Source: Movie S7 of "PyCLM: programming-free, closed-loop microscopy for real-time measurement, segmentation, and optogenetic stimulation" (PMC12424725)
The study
The authors built software that images cells, segments them and computes light patterns in real time, and tested it on cultured human MCF10A epithelial cells.

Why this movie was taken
It tests feedback control with a set point that varies across the field, supplied as a grayscale image. Cells carry a nuclear TagRFP marker (called TagRFP-H2B in the text, TagRFP-NLS in the legends) at variable levels. TagRFP is photochromic: its red fluorescence changes after blue light. Each nucleus is segmented, and a bang-bang (on/off) controller gives it 450 nm light if its intensity is below its local set point. Left: nuclear fluorescence (white). Right: same image with illuminated regions overlaid in teal. The movie legend calls the signal infrared Hoechst dye, but the experiment measures TagRFP, so this is probably the red channel. 20X spinning disk confocal; imaging and light updates every 30 s. Clock is hh:mm. Scale bar 100 µm.

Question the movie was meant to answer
How do nuclear fluorescence and the delivered light vary across the field and over time under this controller?

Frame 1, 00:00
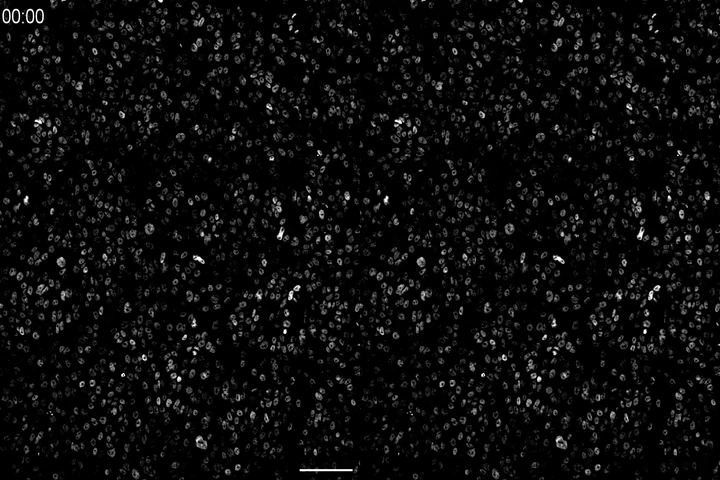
The system is a dense sheet of human MCF10A epithelial cells whose nuclei carry TagRFP, a fluorescent protein that light can switch between brighter and dimmer states. In photochromic red proteins generally, switching involves reversible rearrangement of the chromophore and its surroundings: the excitation light used for imaging can push molecules into a dim state, and blue light can return them to a bright one. A nucleus's brightness therefore depends on how much TagRFP the cell has made and what fraction is bright. The controller can change only the second, within seconds to minutes and without new protein synthesis. It sends 450 nm light to any nucleus below its local set point, so the experiment asks whether cells with unequal expression can be driven to follow an imposed spatial pattern.

At 00:00 the sheet is in its starting state: no nucleus is marked as illuminated, and bright and dim nuclei lie side by side with no obvious gradient, as expected from variable expression. Many nuclei contain dark interiors, probably nucleoli excluding a chromatin-associated marker, though a DNA dye would look similar. A few very bright, compact nuclei probably hold condensed chromatin in dividing or dying cells, and the occasional oversized nuclei may be polyploid.

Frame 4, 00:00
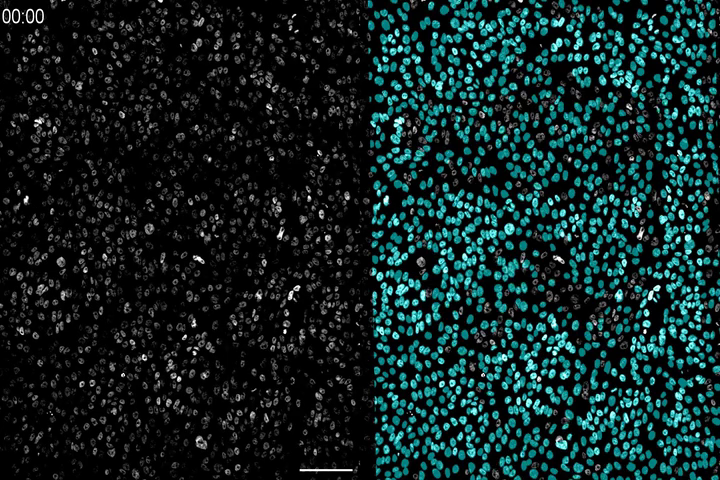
The controller has made its first decision, and most of the sheet now counts as too dim: the large majority of nuclei are assigned 450 nm light, including many whose TagRFP is barely visible and which are probably low expressors. The TagRFP pool is already responding. Within this first half-minute, lit nuclei in what are mostly dim areas brightened by about half and those around the border by about a quarter, while unlit nuclei in the same areas rose only 2-3%. That contrast between neighbours, with positions unchanged, points to the blue light itself moving chromophores into a bright state, far faster than new protein could be made.

The exceptions suggest the spatial set point. Unlit nuclei cluster in patches, notably above and to the right of centre, yet they are only moderately bright, while equally bright or brighter nuclei elsewhere are lit. Their local target is therefore probably lower. Within these patches the faintest nuclei are still lit, as a local threshold predicts. A strip along the extreme left edge is almost wholly unlit and hardly brighter; it may lie outside the controlled area, and serves as an unlit comparison.

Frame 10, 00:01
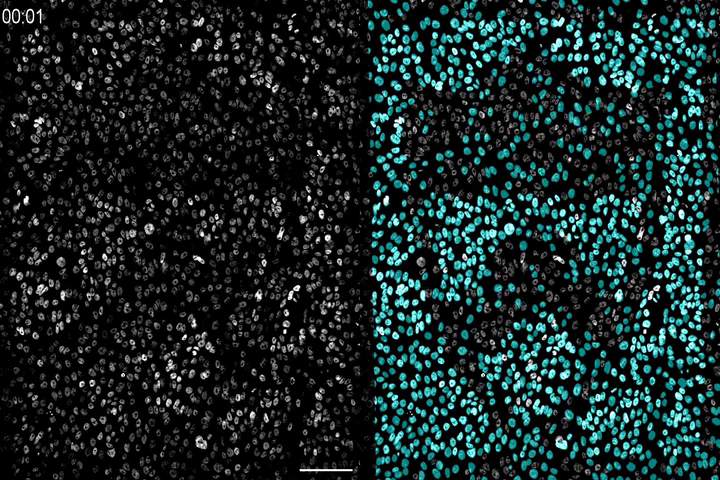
The TagRFP pool keeps responding: blue light is probably shifting chromophores into their bright state, and nuclear fluorescence has risen across much of the sheet. Typical intensity in the lit border nuclei has about doubled since the start, with nuclei holding their positions and shapes, too fast for new TagRFP to be made and mature. In the area above centre, nuclei under light gained roughly 40-60% per update while unlit neighbours gained only 3-4%, and the large unlit nucleus left of centre looks little changed. This strongly favours a light effect over a general drift in the signal.

Many nuclei have now crossed their local set point and lost their light. They lie mainly in a band above the centre, where fewer than half remain lit, and a patch at and below it, extending the earlier unlit clusters and strengthening the case for low local targets there. Nuclei still lit within these areas are mostly faint, probably low expressors. In a broad frame inside the field edges, across the middle and below, brighter nuclei remain lit, so their targets are probably higher and still unmet.

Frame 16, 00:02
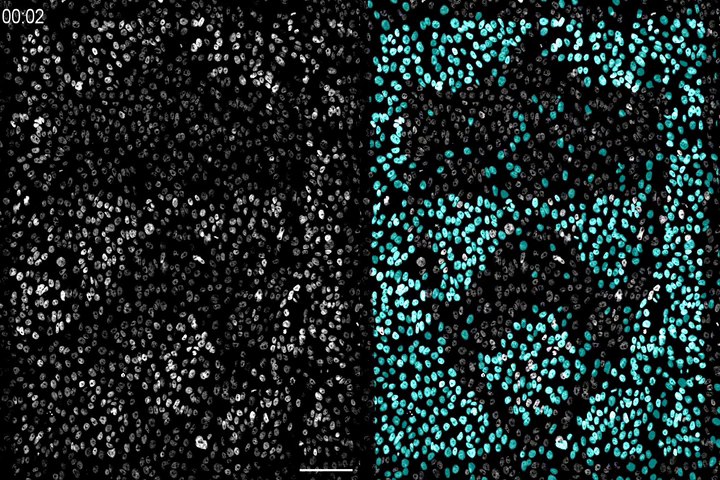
The controller is now sorting the sheet by local target, and the TagRFP pattern itself is starting to follow. In the band above centre and the patch at and below it, most remaining lit nuclei have crossed threshold and lost their light, leaving about a fifth and a tenth of them lit. Around the sides, in two patches flanking the centre, and through much of the lower sheet, nuclei stay lit and have brightened by about a third in one minute, so they now stand out from their unlit neighbours, whose intensity is flat. Because nuclei have kept their places, this contrast probably reflects different fractions of bright-state TagRFP rather than cell rearrangement.

The scattered nuclei still lit in low-target areas are mostly faint. They probably hold so little TagRFP that a larger share must be switched, and some may never reach target. The large round nucleus at the left patch's inner edge has lost its light while neighbours remain lit, as expected if high expressors reach target sooner. The outermost edges are mostly unlit too, so the high-target frame does not extend to the limits of the field.

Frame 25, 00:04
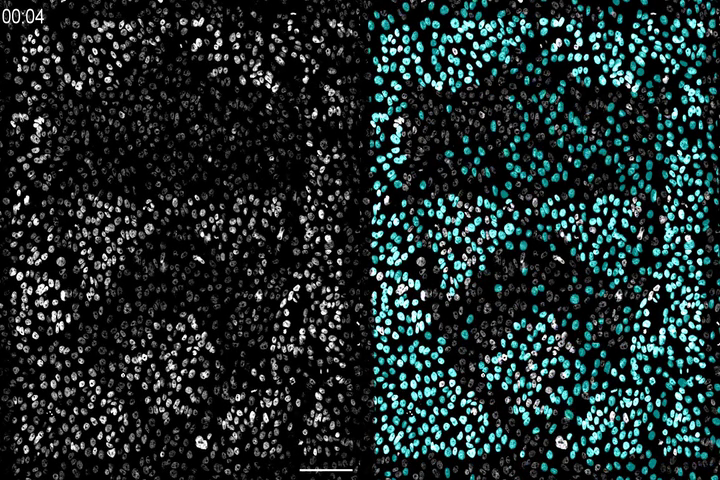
The low-target nuclei have slipped back under their set point, but TagRFP returning to its dim state probably explains only part of it. In the band above centre, lit nuclei first became fewer, then many were lit again, about 60% in its right half and a third in its left. Fluorescence in the right half had fallen by about a quarter in one minute, including 18% within a single update, and nuclei being lit there also dipped slightly. In the companion movie of these cells under alternating light and darkness, TagRFP dims only about 4% per update in the dark. Meanwhile lower-left frame nuclei brightened strongly while those in the upper right stalled, though nearly all were lit. A small tilt or drift of the focal plane, which would make upper-right nuclei look dimmer, fits best; the controller then treats the apparent loss as real.

In the left flanking patch and the patch below centre, more bright nuclei have lost their light, as expected when intermediate targets are met; the right patch has not followed. The large round nucleus at the left patch's inner edge has regained light, showing that crossing is reversible.

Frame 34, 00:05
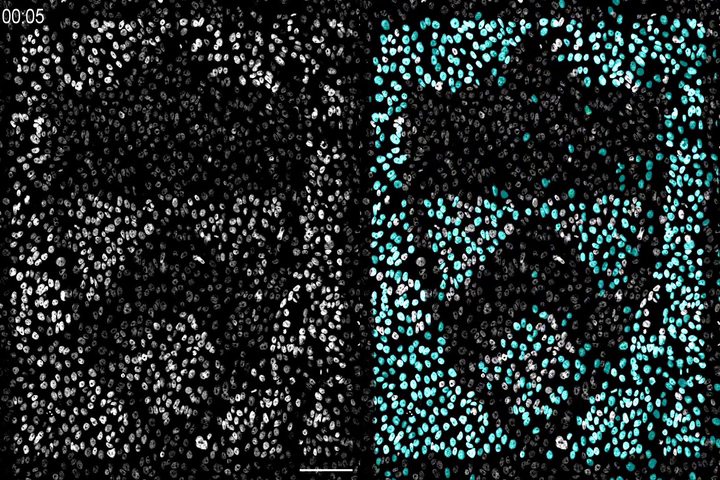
The low-target nuclei have answered their second dose of blue light. In the right half of the band above centre and in the central patch, relit nuclei lost their light progressively until few remained. Nuclei under light there brightened by about 20% per update while unlit neighbours stayed within a few per cent, so this recovery is a genuine photochemical gain in bright-state TagRFP, whatever caused the dip before it. The large round nucleus at the left patch's inner edge also switched off again, completing the on-off cycle expected near a set point.

A few faint nuclei, including some at the band's lower and right edges, stayed lit throughout and probably contain little TagRFP. Over nine-tenths of nuclei in the surrounding high-target frame also remain lit, and they are still climbing: their typical intensity rose by nearly a fifth over these 90 seconds. Activation there is therefore not yet saturated, although the rise is slower than in the first two minutes, as expected when fewer dim-state molecules are left to switch. More nuclei in the lower central patch have met their target, leaving lit and unlit cells intermixed.

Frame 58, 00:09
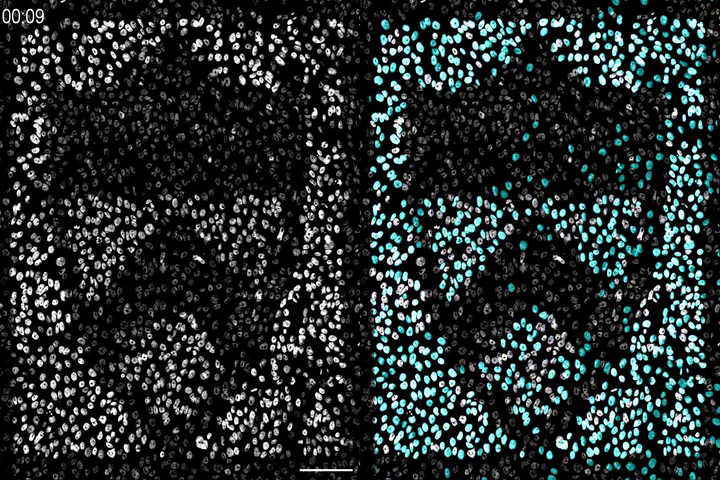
The low-target part of the sheet has settled into maintenance, while high-target nuclei are still accumulating bright-state TagRFP. Nuclei in the surrounding frame gained about a quarter in intensity over these four minutes, with nearly nine in ten still lit, so the spatial contrast keeps growing although nuclei barely move. The rise is slowing, but a ceiling has not yet been reached.

In the low-target band, brightness is roughly flat. Some nuclei were relit around 00:07, most then switched off, and by 00:09 another group was lit, mainly in the right half. Both groups followed drops of about 8% in a single update among unlit nuclei, roughly twice the dark fade seen in the companion light-dark movie. Draining of the bright state probably brings nuclei close to threshold, and a small shared fluctuation in focus or excitation may push them across. Under light, relit nuclei gained 6-12% per update while unlit ones hardly changed.

In the flanking patches and lower central patch, lit and unlit nuclei remain mixed and exchange states at near-steady brightness, as expected near an intermediate target. Several faint nuclei at the band's right edge are still repeatedly lit, suggesting low TagRFP content there.

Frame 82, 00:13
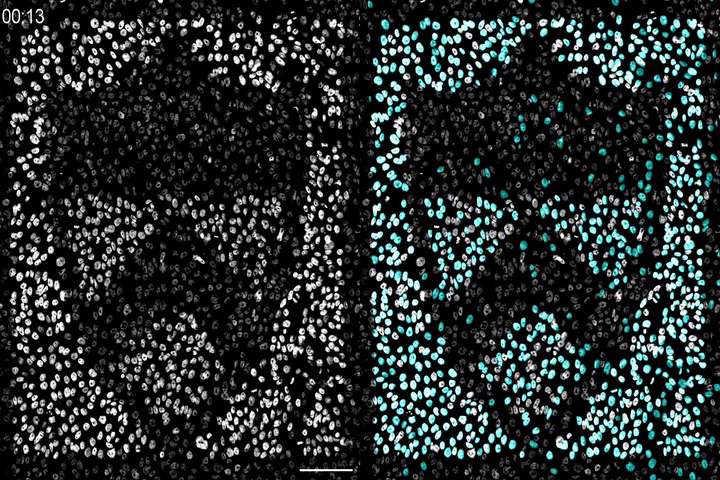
The low-target nuclei now relight in a rapid rhythm. In the band above centre, groups were lit at about 10, 11, 12 and 13 minutes, roughly a quarter of nuclei each time, and fewer in the updates between. A one-minute period is two updates, what an on-off controller can produce when each light decision rests on the image taken one update earlier. Yet successive groups shared few more nuclei than expected by chance, and frame and flanking nuclei alternated in step with the band. Band nuclei that were never lit also dipped by 3-4% just before two of these bursts. A small field-wide fluctuation in focus or excitation therefore probably sets the beat, acting on nuclei that slow loss of bright-state TagRFP has left near threshold. Both halves of the band took part.

Nearly all the faint nuclei at the band's right edge switched off near 00:12, so they hold enough TagRFP to reach this low target at least briefly. Flanking and lower central nuclei still trade states. Most of the surrounding frame remains lit and brightened only about 8% over these four minutes, so its TagRFP is now approaching a plateau.

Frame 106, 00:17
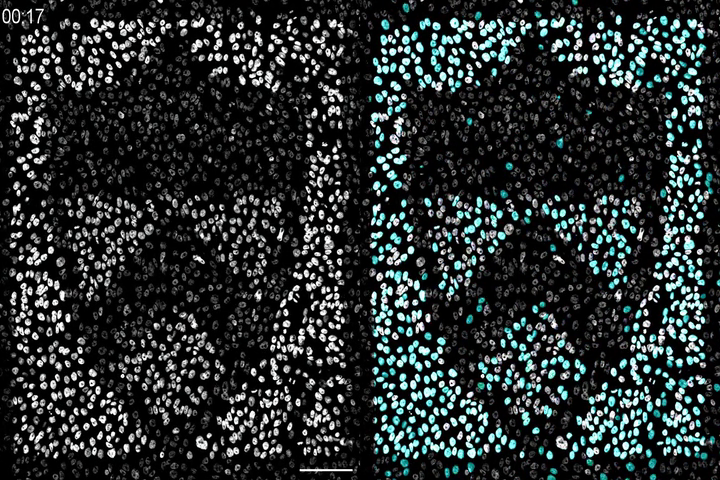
The imposed TagRFP pattern holds, but an abrupt change in how the sheet is imaged has redistributed the light. In the low-target band above centre, one more group was lit around 00:14 in both halves, then almost all went dark and stayed so through 00:17. This quiet spell was not bought by blue light: between 14 and 15 minutes unlit nuclei in the band's right half brightened by about 15% per update for two updates. In the companion light-dark movie, unlit TagRFP only fades. At the same time lower-left frame nuclei lost about 7%, though nearly all were lit, and the upper-right frame gained over 10%. Opposite changes across the field point to a tilt or shift of the focal plane, which sharpened the upper right at the lower left's expense.

The controller followed the apparent change: many upper-right frame nuclei lost their light, nearly all lower-left ones kept or regained it, and close to half of those along the bottom edge were lit around 00:15 to 00:16. The left flanking patch was mostly unlit at 00:15 and largely lit at 00:16. From then on, band nuclei faded by a few per cent per update, the pace of genuine dark-state return.

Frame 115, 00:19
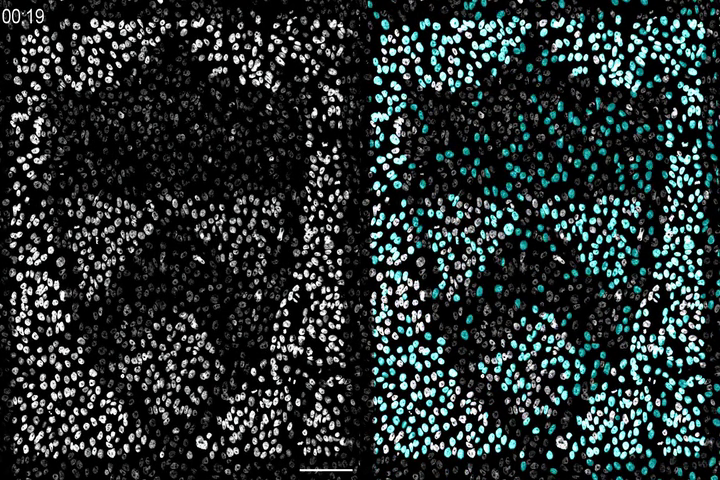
Low-target nuclei have slipped back below their set point. In the band above centre lit nuclei were few at first, then multiplied by 00:19, to about a third in the left half and half in the right. Dim nuclei around the centre, to the right of the lower central patch and along the right edge joined them, as did the large round nucleus at the left patch's inner edge. Slow dark-state return had been lowering the band for several minutes, but the final drop was too fast for it: unlit nuclei in the right half lost about 16% in one update and 10% in the next, against about 4% for TagRFP in darkness in the companion movie. Altogether these nuclei dimmed by about 30%.

Lower-left frame nuclei meanwhile became slightly brighter and several lost their light, while the right frame dimmed and most of it stayed lit. This opposite left-right response probably marks the focal plane shifting back toward its earlier position. It also means that switch-offs at the left need not be true arrivals at a high target.

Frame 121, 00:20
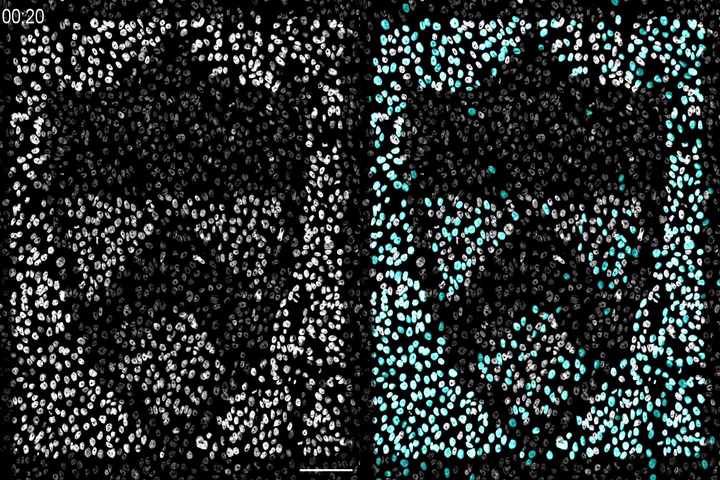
The low-target nuclei have recovered from their dip through two causes acting at once. In the band above centre and the central patch, many nuclei stayed lit through one update, then almost all switched off together, leaving a scattered few. During that update lit nuclei in the band's right half brightened by more than half, but unlit neighbours also rose by about 17%. The extra gain of the lit nuclei is the photochemical part, blue light returning TagRFP to its bright state; the gain without light is probably the focal plane moving again. The large round nucleus at the left patch's inner edge switched off first. Many flanking nuclei, especially in the upper part of the right patch, also passed their targets.

The high-target frame reversed its left-right difference: nuclei at the lower left dimmed slightly and nearly all regained light, while those in the upper right brightened and about a third lost it. Opposite brightness changes within 30 seconds argue against a uniform lamp fluctuation and for a focus tilt, so these switches do not by themselves show TagRFP draining from high-target nuclei.

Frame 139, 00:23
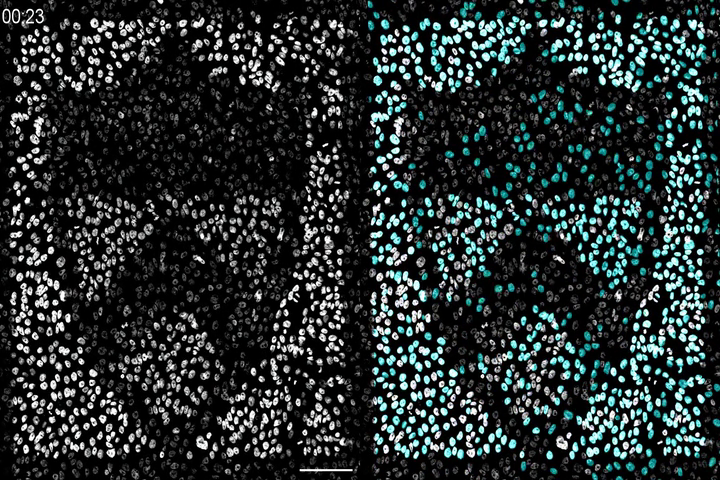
Low-target nuclei have dipped below their set point again, mainly because the sheet is probably tilting in and out of focus. The band above centre stayed nearly quiet through 00:21, a few scattered nuclei were lit through 00:22, and many central and right-hand nuclei were lit together at 00:23. Between 21 and 23 minutes the right half of the band dimmed by about 40%, with unlit nuclei losing 19% in a single update, several times faster than TagRFP fades in darkness. The other targets show the same split: most nuclei in the right flanking patch and right frame dimmed and are now lit, while left and lower-left frame nuclei brightened and many lost their light.

One cell beside the large round nucleus shows a real change of state: its chromatin, already coarse and ring-like, has condensed into compact, irregular chromosomes by 00:23, as in late prophase or prometaphase. TagRFP stays on the chromosomes rather than dispersing into the cytoplasm, as expected for a histone-bound marker. Otherwise nuclei have barely moved and the imposed pattern is unchanged.

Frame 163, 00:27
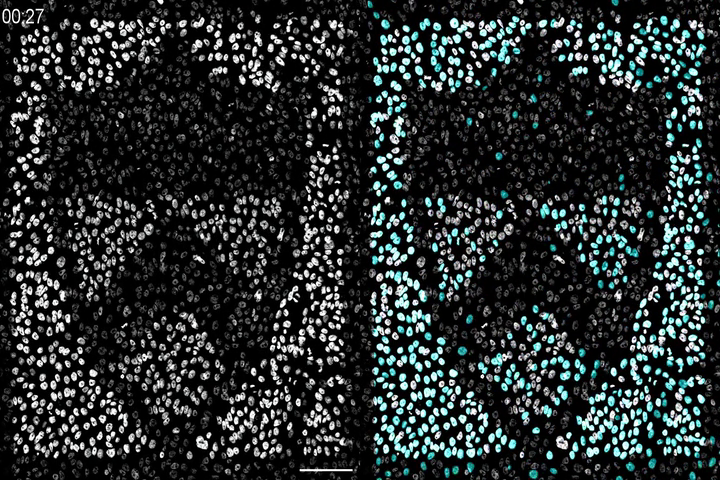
Low-target nuclei have recovered from their dip, and this time the recovery looks like TagRFP photochemistry. In the band above centre, lit nuclei first increased, spreading into the left half, then thinned to a scattered minority by 00:25 and only a few by 00:27. Early in this recovery lit nuclei gained 12-18% per update while unlit neighbours stayed flat or faded slightly, with no sudden field-wide jump. The exit was therefore staggered cell by cell, as expected if each nucleus needs its own dose to cross threshold. The band's right half settled dimmer than it was around 00:21, so the preceding shift in focus probably persisted.

The high-target frame reversed again, slowly: by 00:25 more left and lower-left nuclei had regained light, and by 00:27 the right frame had brightened by several per cent and more of its upper part had switched off. The left flanking patch went from about 70% lit to a third, while half of the right patch stayed lit. The condensed cell beside the large round nucleus drew its chromosomes into a narrow bar, probably a metaphase plate seen edge-on.

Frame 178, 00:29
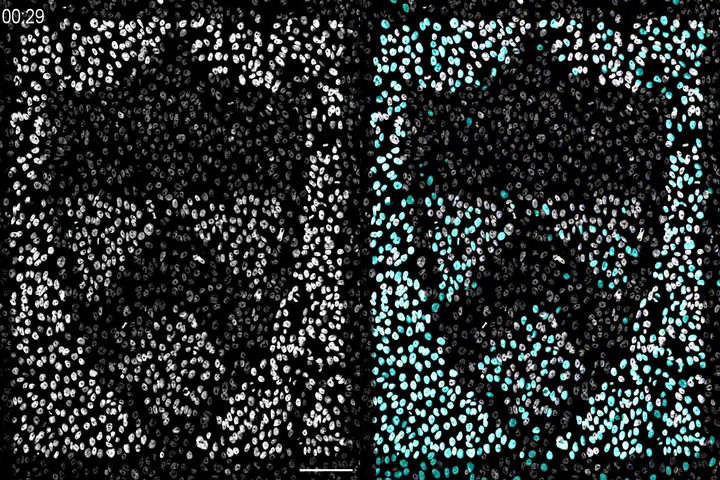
Low-target nuclei have completed another short correction, probably losing just enough bright-state TagRFP to fall below threshold and regaining it from a brief blue-light dose. In the band above centre, about ten nuclei were lit at first, then roughly a quarter of the band, most of it central and right, near 00:28. Lit nuclei gained about 10% per update while unlit ones stayed flat, and within a minute almost none remained lit. Only after that did unlit nuclei in the right half brighten by about 24% in one update, with lower-left frame nuclei dimming by 6%. Such a gain without light probably reflects another shift in the focal plane, and it helps keep the band dark at the end.

The same shift explains the late redistribution of light: the right flanking patch and right frame brightened and many of their nuclei switched off, while nearly all lower-left frame nuclei and many at the bottom edge were lit. The imposed bright, intermediate and dim zones nonetheless remain distinct. The dividing cell beside the large round nucleus still holds its narrow plate.

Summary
MCF10A nuclei hold TagRFP whose brightness depends on how much the cell has made and, probably, on the fraction light has switched to a bright state. At 00:00 bright and dim nuclei were intermixed. The first decision lit most of the sheet, and lit nuclei brightened within 30 seconds while unlit ones hardly changed, too fast for new synthesis. By 00:02 nuclei with low targets were mostly unlit, while the surrounding frame, flanking patches and lower central patch stayed lit. The frame kept brightening for about 13 minutes, ever more slowly, then levelled off at roughly six times its starting display intensity; the pattern lasted to 00:29 with nuclei almost stationary. Maintenance was active: low-target nuclei faded, regained light and switched off, gaining brightness under light when unlit neighbours did not. Superimposed on this, at about 3, 15, 19, 23 and 29 minutes, the upper right and lower left changed brightness in opposite directions, at times without light, probably because the focal plane tilted or shifted. The controller corrected these apparent changes as if they were real.

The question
The movie answers this clearly for the pattern and partly for control accuracy. From little spatial order at 00:00, TagRFP became highest in the frame, intermediate in the flanking and lower central patches, and low in the band above centre, around the centre and at the outer edges. Control also evened out neighbours: in the flanking patches, the gap between dim and bright nuclei (tenth and ninetieth percentiles) shrank from at least fivefold to about 1.5-fold, although clipping of dim pixels may exaggerate the starting spread. Light delivery began widespread and was sorted by 00:02. The lit share of the frame then fell from nearly all to about three-quarters, the patches stayed mixed, and the band was mostly dark between brief bursts. Each decision followed the image one update earlier. Without the set-point image, error from target cannot be judged, and some bright pixels are clipped.

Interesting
1. About half of frame nuclei stay lit at nearly every update after 00:13. They are dimmer than frame nuclei that cycle, and nuclei faint at the start were lit more often. Low TagRFP content probably limits them, although activation balancing loss could add to this. Moderately sure. Test: plot each nucleus's plateau against total TagRFP, at several blue doses.

2. Unlit nuclei in the band's right half brightened by about 15-24% in one update near 15, 19 and 29 minutes. In the companion light-dark movie, unlit TagRFP fades about 4% per update, so chemistry cannot explain these jumps. Fairly sure of an imaging cause, less sure that it is focus rather than excitation. Test: add a non-photochromic nuclear reference and focus tracking, and control on the ratio.

3. A cell beside the large round nucleus condensed its chromosomes by 00:23 and formed a probable metaphase plate, with TagRFP staying on the chromosomes. This favours the H2B fusion named in the text over a freely diffusing NLS marker. A very bright, compact, elongated nucleus near the centre kept its shape throughout, so it is probably dying or arrested; low to moderate confidence. Test: image longer, with caspase and phospho-histone H3 staining.

